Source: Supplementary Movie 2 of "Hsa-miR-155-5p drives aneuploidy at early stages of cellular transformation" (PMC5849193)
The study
The authors ask whether the microRNA miR-155 influences spindle checkpoint proteins, chromosome behaviour in mitosis and chromosome number, using human osteosarcoma cells (U2OS) and human dermal fibroblasts undergoing transformation in culture.

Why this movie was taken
To follow chromosomes through mitosis in living cells. The U2OS cells stably express histone H2B fused to yellow fluorescent protein (YFP-H2B, shown in green), which marks chromatin; the spindle and cell outline are not labelled. The cells were infected with a lentivirus carrying miR-155 (if this is Movie 2). Single panel, 40X oil objective, one image every 5 min at 37°C. The printed clock runs from T0 to 160 min; the authors start timing at prometaphase. No scale bar is shown.

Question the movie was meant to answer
How do the chromosomes behave between prometaphase and the end of mitosis in these cells, and how long does each stage take?

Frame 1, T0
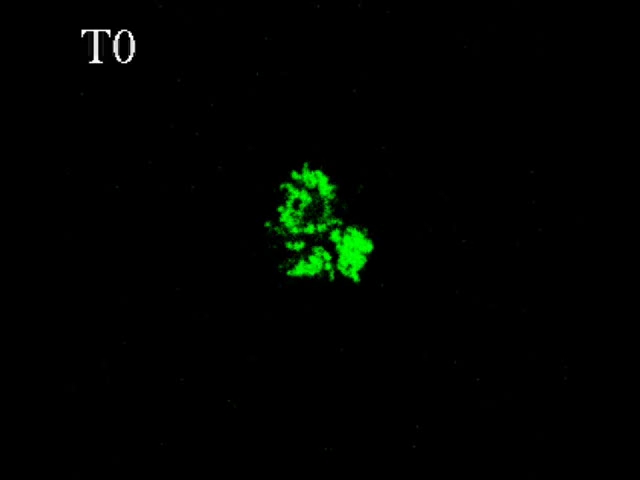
The system is a human osteosarcoma cell entering division, and the question is whether it can sort its chromosomes equally. In prometaphase, once the nuclear envelope has broken down, spindle microtubules capture each chromosome at its kinetochores and move it toward the spindle equator. Kinetochores that lack proper attachment normally keep the spindle checkpoint on: Mad2 and BubR1 hold Cdc20 and so restrain the APC/C, which delays sister separation. If extra miR-155 alters checkpoint proteins, it could change how long the cell waits or how accurately it segregates. U2OS cells are already chromosomally unstable, so an error in one cell would not by itself implicate the microRNA.

YFP-H2B shows condensed chromatin in rough clumps and arm-like projections, with no smooth nuclear outline and no metaphase plate, which fits the authors' prometaphase start. The chromosomes are unevenly spread: a ragged ring surrounds a chromatin-poor centre, two denser masses lie beside it, and a few small pieces sit apart. Prometaphase chromosomes often form a ring around the young spindle, so the ring may be normal. The separate masses could reflect incomplete congression, a multipolar spindle or an originally lobed nucleus; without a spindle label, this frame cannot decide.

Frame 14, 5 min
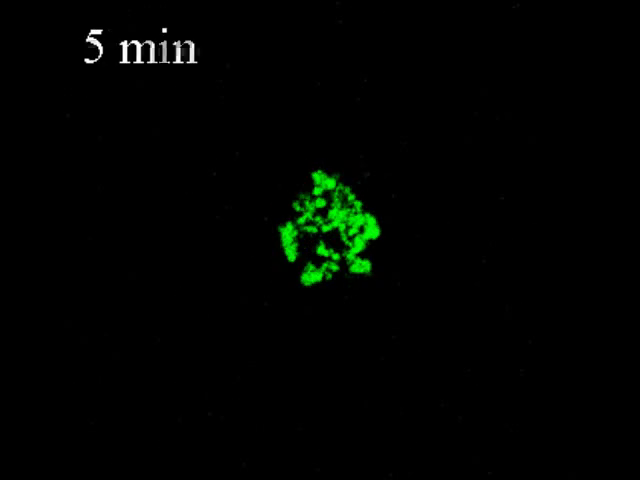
The cell is still in prometaphase, and its chromosomes are being moved vigorously without yet gathering at one equator. Within 5 min the ragged ring has broken up and the compact mass beside it has opened into a looser network of clumps. An elongated block of chromatin now sits apart on the opposite flank, and other clumps lie around a new chromatin-poor space. Such reshuffling weakens the idea that the masses merely preserve a lobed nucleus. It is probably driven by microtubule capture, with kinetochore motors such as dynein and CENP-E pulling and pushing chromosomes. The 5 min interval is too long to follow individual chromosomes, and cell rotation or a focus shift could account for part of the change.

The chromatin covers about as wide an area as before, so there is no clear net congression. The outlying clumps could be chromosomes near poles or the arms of a multipolar arrangement. Unattached kinetochores would probably still be keeping the checkpoint on, and no sister separation is evident, but this early neither shows a delay.

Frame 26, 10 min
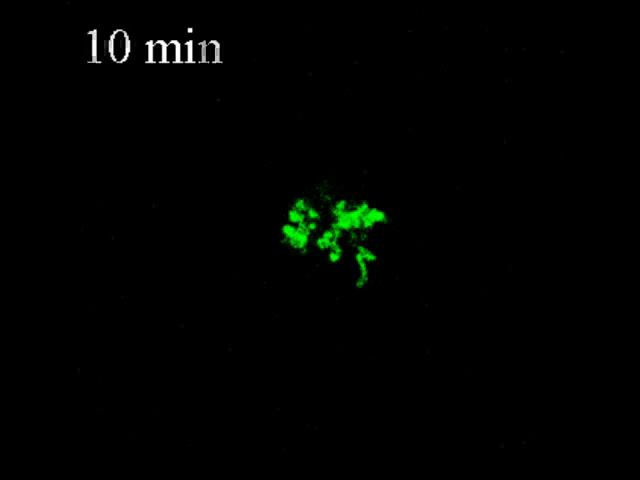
The chromosomes are being drawn into fewer, more compact groups, but the cell still has no single metaphase plate. The loose network has given way to a cluster on one flank, a larger dense mass opposite with a short branch reaching inward, and a thin, forked thread lying apart. Spindle microtubules are probably gathering neighbouring chromosomes, while the thread may be one or a few chromosomes not yet brought to the main groups.

Less chromatin is visible than at 5 min, and only a faint haze remains near the former outer lobe. DNA cannot disappear this fast, so some chromosomes have probably left the focal plane; the apparent compaction is therefore only partly trustworthy.

The groups are unequal and irregular, not paired parallel sets, so anaphase is unlikely though not excluded. Persistent separate masses keep a multipolar spindle possible, but a tilted or still-assembling bipolar one would also fit. Ten minutes is still within ordinary prometaphase, so checkpoint strength cannot be judged.

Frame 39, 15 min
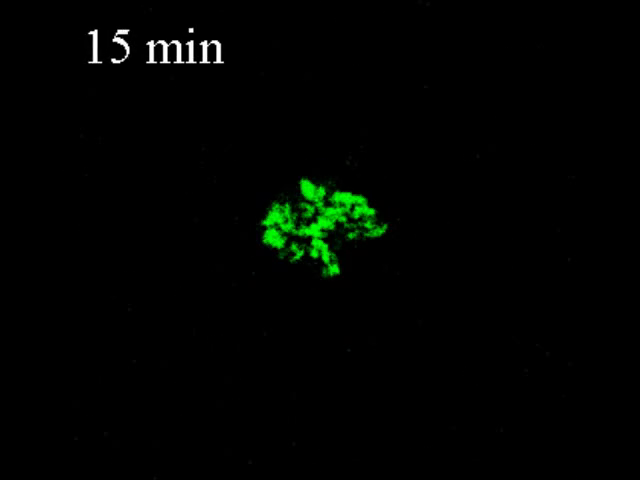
The chromosomes are still being rearranged in prometaphase, and they now form one branched, connected assembly rather than separate groups. Chromatin spans the former gap between the flank cluster and the larger mass, and arms reach outward from this central junction. The isolated forked thread is no longer seen; it may have joined the nearby arm or left the focal plane.

A bright lobe has returned where only haze remained at 10 min, and more chromatin is visible overall. This supports the earlier suspicion that chromosomes had gone out of focus, so the compaction into fewer groups described then was probably largely a sectioning effect.

Arms meeting at a centre are what chromosomes lined up between three or more spindle poles would produce, but a tilted, incompletely congressed bipolar spindle could look similar. With no straight plate and no separating sister sets, anaphase has not visibly begun, consistent with an active checkpoint but not proof of one.

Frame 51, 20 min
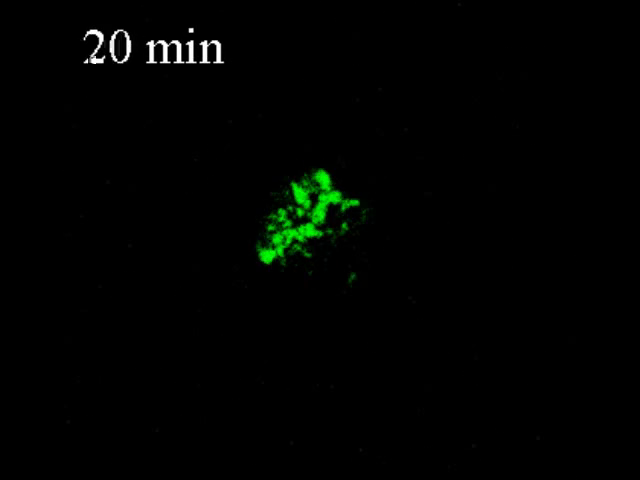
The chromosomes now share one dominant axis, the first hint in this movie that they may be congressing toward a common equator. The branched assembly of 15 min has become a broad, oblique band: the long arm is gone, the far flank has drawn in or dimmed, and dense clumps mark both ends. On a bipolar spindle, sister kinetochores attached to opposite poles, helped by chromokinesins pushing on the arms, would probably produce such alignment.

The band is still wide, with chromatin-poor gaps and side branches, so it is not a tight metaphase plate. A small, faint piece lies apart near the former arm tip. It may be a chromosome left near a pole, or the in-focus edge of an arm that has tilted away, because total visible chromatin has fallen again.

The single axis weakens the multipolar reading from 15 min without excluding it. Sister sets are not separating, and 20 min does not yet show an abnormal delay.

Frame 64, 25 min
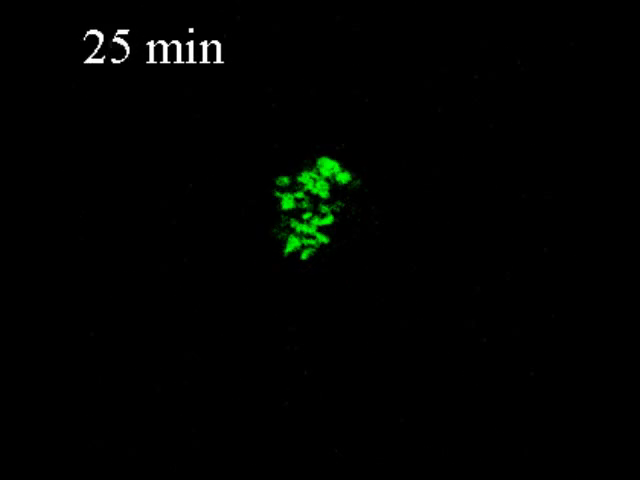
The chromosomes keep one dominant axis, which has swung by about 25 degrees, but they have hardly drawn closer together and still have not formed a metaphase plate. The band's side branches have retracted or left focus and the small outlying piece is no longer seen, yet the area enclosed by the main mass has shrunk by only about 4%, so there is little net congression in this interval. The turn of the long axis probably reflects rotation of the spindle or cell, both common before anaphase.

Chromatin now resolves into separate blocks and short rods, probably single condensed chromosomes or small groups. Several rods in the lower half lie across the long axis. Chromosomes under tension between two poles could lie this way, but without kinetochore or spindle labels this is a guess.

A narrow, chromatin-poor gap divides the band into two clusters. It is unlikely to be anaphase: the clusters are ragged, unmatched and still linked by scattered pieces. The band reported at 20 min was therefore not yet a stable alignment. Prometaphase lasting 25 min is somewhat long but not clearly abnormal for a cancer cell line.

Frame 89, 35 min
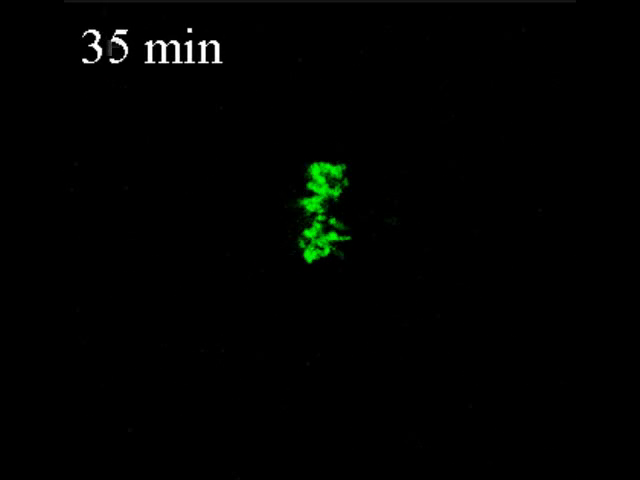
The chromosomes are converging on an equator seen nearly edge-on, making this the closest approach to a metaphase plate so far. Over 10 min the chromatin has narrowed by roughly a third while its length has barely changed. The clumps on one flank drew in first, by 30 min, and the rest then closed into an upright band. Narrowing along one axis is what a mostly bipolar spindle would produce as paired kinetochores settle midway between its poles, so the multipolar reading weakens further.

The plate is still ragged. Thin rods project sideways from its lower half, probably chromosome arms trailing from centromeres at the equator, or chromosomes still arriving. A narrow waist persists, but the two clusters have not moved apart, which argues against anaphase. A very faint smudge well off one flank could be an out-of-focus polar chromosome or merely background. If real, its unattached kinetochores could keep the checkpoint on; 35 min alone does not show abnormal delay.

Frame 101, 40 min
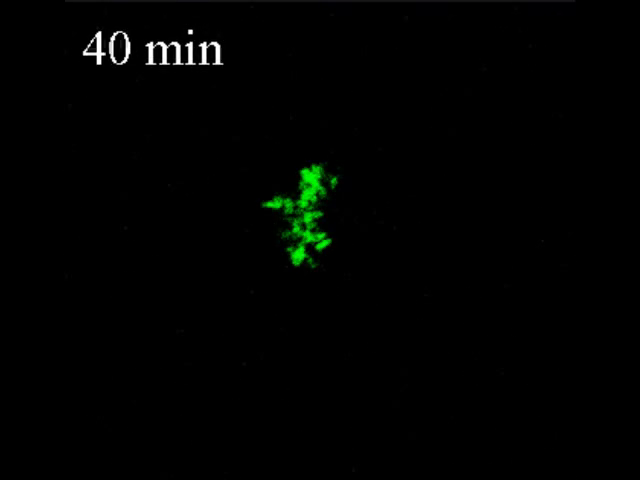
The chromosomes are still settling onto the equator, but the plate has not tightened as a whole, so the cell has a nearly formed metaphase plate rather than a finished one. The upper half has narrowed to a compact bar, and chromatin now fills much of the waist seen at 35 min, while scattered rods keep the lower half about as broad as before. The filled waist supports reading the two clusters as parts of one plate rather than separating sister sets.

An arm of chromatin now reaches out from mid-plate, roughly along the presumed spindle axis, where there was only a short bump with faint haze. It could be one or a few chromosomes pulled toward a pole by uneven kinetochore attachment, or a late-arriving chromosome newly in focus. A third spindle pole would also give a side branch, so multipolarity is not excluded. A small piece and a short rod lie on the opposite flank, while the faint distant smudge is no longer seen. If any of these chromosomes lack proper attachment, the checkpoint would probably still be on; no anaphase is visible.

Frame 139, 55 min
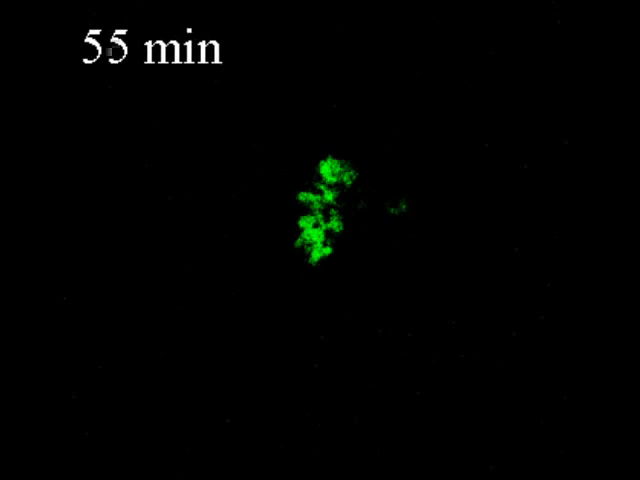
The spindle completed most of its alignment and then failed to hold a tight plate, while at least one piece of chromatin stayed away from the equator. By 45 min the mid-plate arm had drawn in to a short bump and the chromosomes formed their narrowest band yet, which fits late congression on a mainly bipolar spindle and weakens the third-pole explanation for that arm. By 50 min the band had widened again, with rods lying across it, and at 55 min gaps remain. Kinetochore oscillation, imperfect attachments or a tilt of the plate could each cause this loosening.

A faint piece was visible on the flank opposite that arm by 45 min and has since become several times brighter, about 0.7 plate lengths from the plate's midline. The faint smudge of 35 min lay on the same flank at the same distance, so it was probably this piece and not background. One or a few chromosomes, or a fragment, held near a spindle pole and drifting in and out of focus would fit; no pole is labelled. If it carries unattached kinetochores, they could be sustaining the checkpoint: no sister sets have separated at 55 min, a wait somewhat long but not proof of miR-155 action.

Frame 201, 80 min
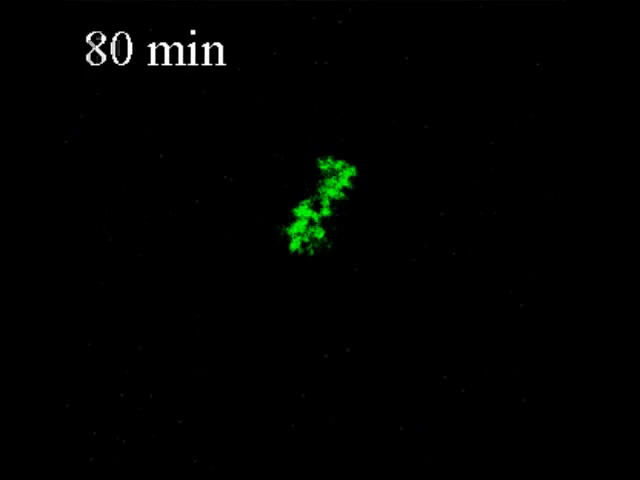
The cell is still held before anaphase, and it is unclear whether its outlying chromatin has reached the plate. The faint piece stayed out on the flank at a constant distance through 60 min and was not seen at 65 min, when small pieces flanked the plate on both sides. At 70 min a short rod lay close beside the upper plate, and by 75 min it was no longer separate, which fits late congression of a chromosome. However, the rod was more than three times brighter than the faint piece and lay closer to the plate's end, so it need not be the same chromosome; the faint piece may simply have left focus.

The plate meanwhile turned to an oblique axis, probably by spindle rotation, and was slimmest at 75 min. Its lower half then showed two strands, but the upper half stayed single and the strands did not part by 80 min, so this is not anaphase.

Eighty minutes is long beside the median of 42 min from envelope breakdown to anaphase in untreated HeLa cells (PMC5732777). It is less striking under this study's own imaging: in the companion movie one cell took 90 to 95 min from prometaphase. A working checkpoint could explain the wait, as could phototoxicity; so far it argues against complete checkpoint loss in this cell, but not against a partial weakening.

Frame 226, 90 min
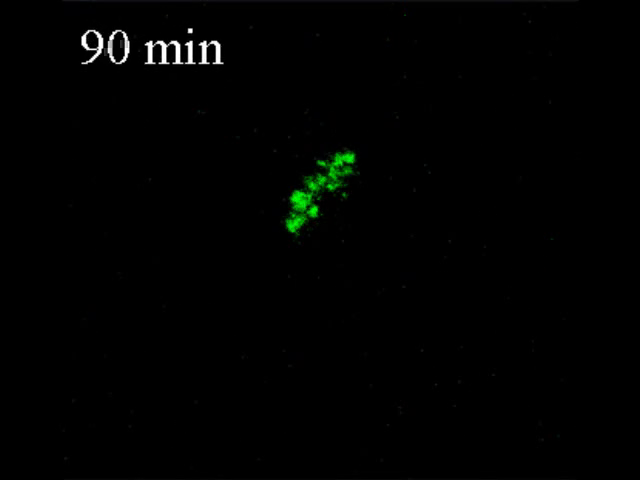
The cell is still holding its sister chromatids together and has drawn its chromosomes into another slim plate, so it remains in a prolonged prometaphase or metaphase at 90 min. The two strands in the lower half have not moved apart. By 85 min the plate had lost the hooked end of its upper half and showed a gap near its middle, and by 90 min chromatin bridged that gap. An opening that closes again fits chromosomes shifting within the plate, or a change in optical section, better than anaphase, in which cohesin cleavage makes separation irreversible.

The plate has also turned further, probably with the spindle. Less chromatin is visible, so part of the narrowing may be loss of focus or bleaching rather than tighter alignment. Small bits beside the upper half may be chromosome arms or a poorly aligned chromosome.

With no distant piece now visible, a sustained checkpoint would need faulty attachments within the plate or chromosomes out of focus. Slow APC/C activation could also explain the wait.

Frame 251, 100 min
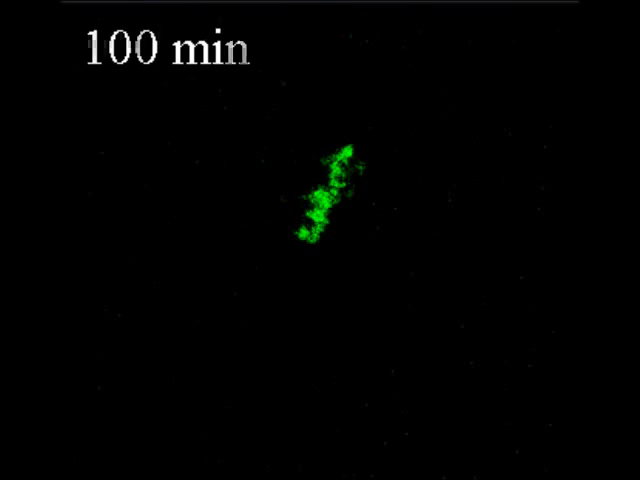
The cell remains stalled with its chromosomes at the equator: at 100 min they form a slim, nearly continuous plate, and no sister sets have separated. By 95 min the lower half, which earlier showed two strands, had become a chain of clumps joined to the upper half by a thin bridge; by 100 min the middle had filled in. Such reshuffling within one plate fits bi-oriented chromosomes oscillating, or a changing optical section, and further weakens the idea that those strands were early anaphase.

The plate has also turned back toward its earlier upright axis, mostly after 95 min. This reversal suggests a rocking spindle, probably pulled by cortical dynein on astral microtubules, although movement of the whole cell would look the same.

A faint piece now lies just beside the upper half, possibly a poorly aligned chromosome or an arm partly out of focus. If it lacks proper attachment, it could be prolonging the checkpoint; the long wait alone does not show what miR-155 does.

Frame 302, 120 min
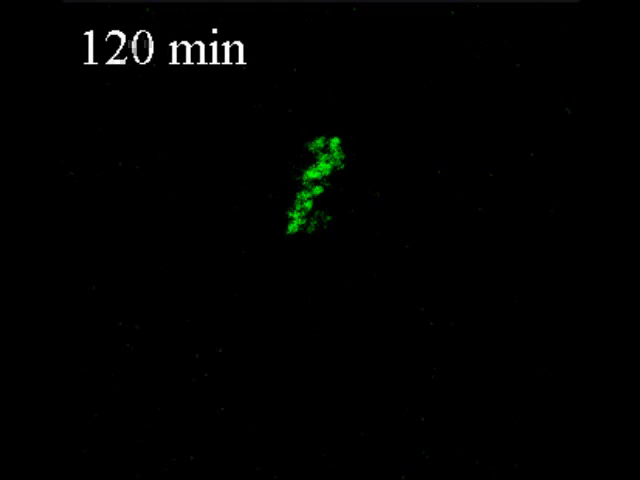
The cell is still held at metaphase two hours into mitosis, keeping its chromosomes at one equator without separating the sister sets. The plate keeps nearly the same length and tilt, so the earlier rocking has largely paused. Within it the chromatin keeps rearranging: a gap opened at mid-plate by 110 min, with short rods lying across the axis, and closed again by 115 min. This fits chromosomes oscillating on attached microtubules, or a shifting optical section.

The piece beside the upper half brightened and joined the plate at 105 min, then faded, so it was probably a chromosome or arm at the plate's edge rather than one stranded near a pole. By 120 min the upper end is forked, and a faint patch flanks the lower end. These could be loosely aligned chromosomes or a tilted plate edge. In other cells, prolonged metaphase can pull sisters apart prematurely (cohesion fatigue), but this frame cannot show that. The hold still suggests restrained APC/C, whether by an active checkpoint or slow activation.

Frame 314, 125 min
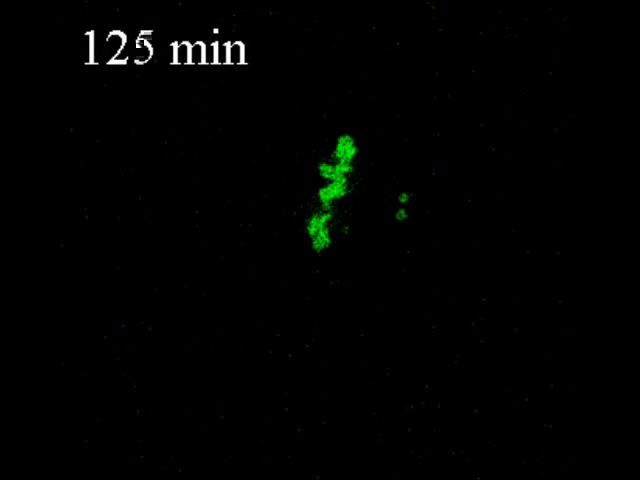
The cell is still held before anaphase at 125 min, its sister chromatids together in one irregular plate, but two small bodies now lie well off one flank. They were not visible at 120 min. They sit on the same flank and at the same distance from the plate's midline as the faint piece seen up to 60 min, a site that would fit one spindle pole. Chromosomes or fragments held near that pole, out of focus in between, are therefore a good explanation, and that earlier piece may never have joined the plate. They are brighter than it was, and they are round and look hollow, so newly stranded chromosomes, fluorescent vesicles or membrane-wrapped chromatin are also possible. If they carry unattached kinetochores, they could help keep the checkpoint on.

The plate is brighter and slightly longer, and more upright, probably because it has shifted in focus and the spindle has rocked again. Its upper fork has become a short side stub lower down, and the patch by the lower end has shrunk to a speck, which fits loosely aligned chromosomes or arms moving at the plate's edge. A near-gap divides the plate across its length, not into parallel sister sets, so it is not anaphase.

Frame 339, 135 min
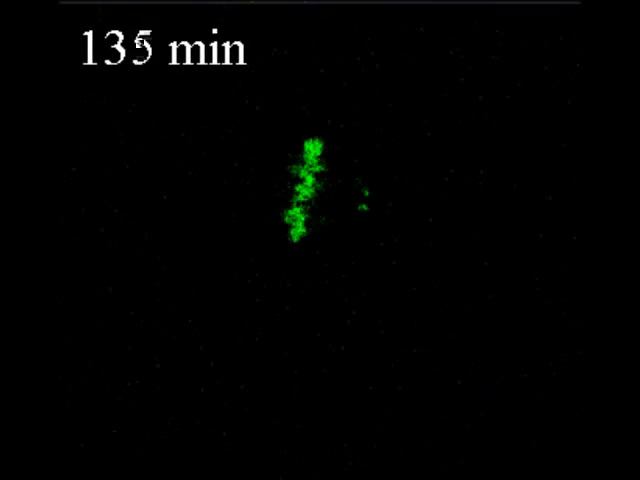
The cell is still held before anaphase at 135 min, and its chromosomes have drawn into a slimmer, straighter plate. The side stub merged into a broad mid-plate clump with rods lying across the axis by 130 min, and that clump then narrowed by 135 min. This fits a loosely aligned chromosome or arm being pulled back to the equator by its kinetochore microtubules. The near-gap has partly filled, again arguing against a lasting split. The plate is also shorter and dimmer, so part of the tightening may be a focus change.

The two small bodies have persisted and move with the plate, so they are probably in the same cell, though stage drift would move everything together. They have also come about 15% closer to its midline, mostly after 130 min. If they sit near a pole, the spindle may have shortened or tilted slightly; a slow approach to the plate would look the same. They no longer look clearly hollow, which weakens the vesicle reading of 125 min, but they have faded by about half. Without a kinetochore label, whether they sustain the checkpoint remains a guess.

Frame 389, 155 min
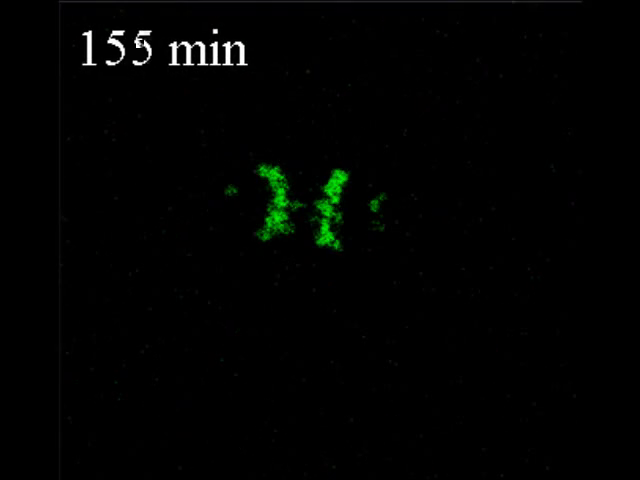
The cell has entered anaphase after about 145 min: its sister chromatids have parted and are being pulled toward opposite poles. The plate held until 140 min, loosened at 145, split unevenly into trailing strands by 150, and formed two separate sets of similar size by 155. The APC/C has therefore probably driven securin destruction, letting separase cut cohesin. Each set bends toward its presumed pole, strongly favouring a bipolar spindle. A short, faint arm between the sets could be a lagging chromatid or a trailing arm; no complete bridge is visible.

Only one of the two outlying bodies was clear at 145 and 150 min, still off the same flank. At 155 min chromatin-like pieces lie beyond both sets, at equal distances from the midpoint between them, as pieces held near two spindle poles would. If these are unaligned chromosomes, anaphase began despite them, implying a weakened or satisfied checkpoint and risking unequal inheritance. Acentric fragments or vesicles remain possible. In transformed cells polar chromosomes are prone to fail alignment even in unperturbed mitosis (PMC12540835), so these stragglers fit leaky checkpoint control after a long delay but cannot establish a miR-155 effect.

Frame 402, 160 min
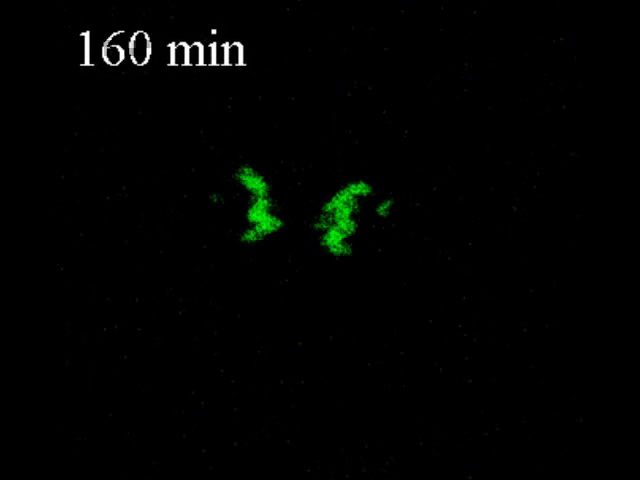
The spindle is carrying the two sister sets farther apart, so the cell is now in late anaphase, and the gap between them is clear of visible chromatin. The sets' separation has grown by about half in 5 min. The faint arm between them is gone, so it was probably a trailing arm drawn in rather than a stuck bridge, though loss of focus is possible. A blunt point on one set and haze on the other still face the equator, probably arms lagging behind their centromeres.

The outlying pieces have moved outward almost in step with the sets. If they sit near the poles, this favours spindle elongation (anaphase B), driven by antiparallel microtubule sliding and cortical dynein. One is now a compact rod, which favours chromatin over vesicles; the other has faded. If they are chromosomes, each daughter could inherit an error, perhaps as a micronucleus.

Mitosis ends off-screen: cytokinesis and nuclear re-formation are not shown. This cell waited long, then segregated mainly bipolarly with stragglers; one cell cannot assign either feature to miR-155.

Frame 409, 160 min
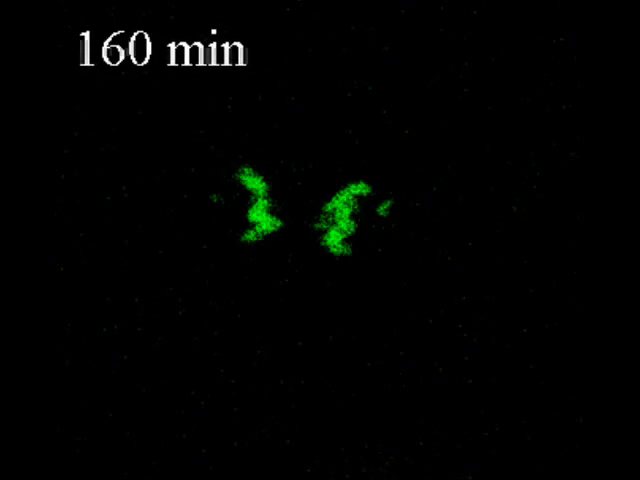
The cell shows no further change: this is the same 160 min time point held on screen, with both sister sets and the two outlying pieces exactly where they were. The stillness therefore does not mean that the spindle has stopped elongating, and it adds no evidence about whether the outlying pieces will rejoin the daughter sets.

The record ends in late anaphase, with chromatin still condensed. It gives a long wait of roughly 145 to 150 min from the authors' prometaphase start to sister separation, then only about 10 min of visible segregation. The length of telophase, and whether the stragglers become micronuclei, remain unknown.

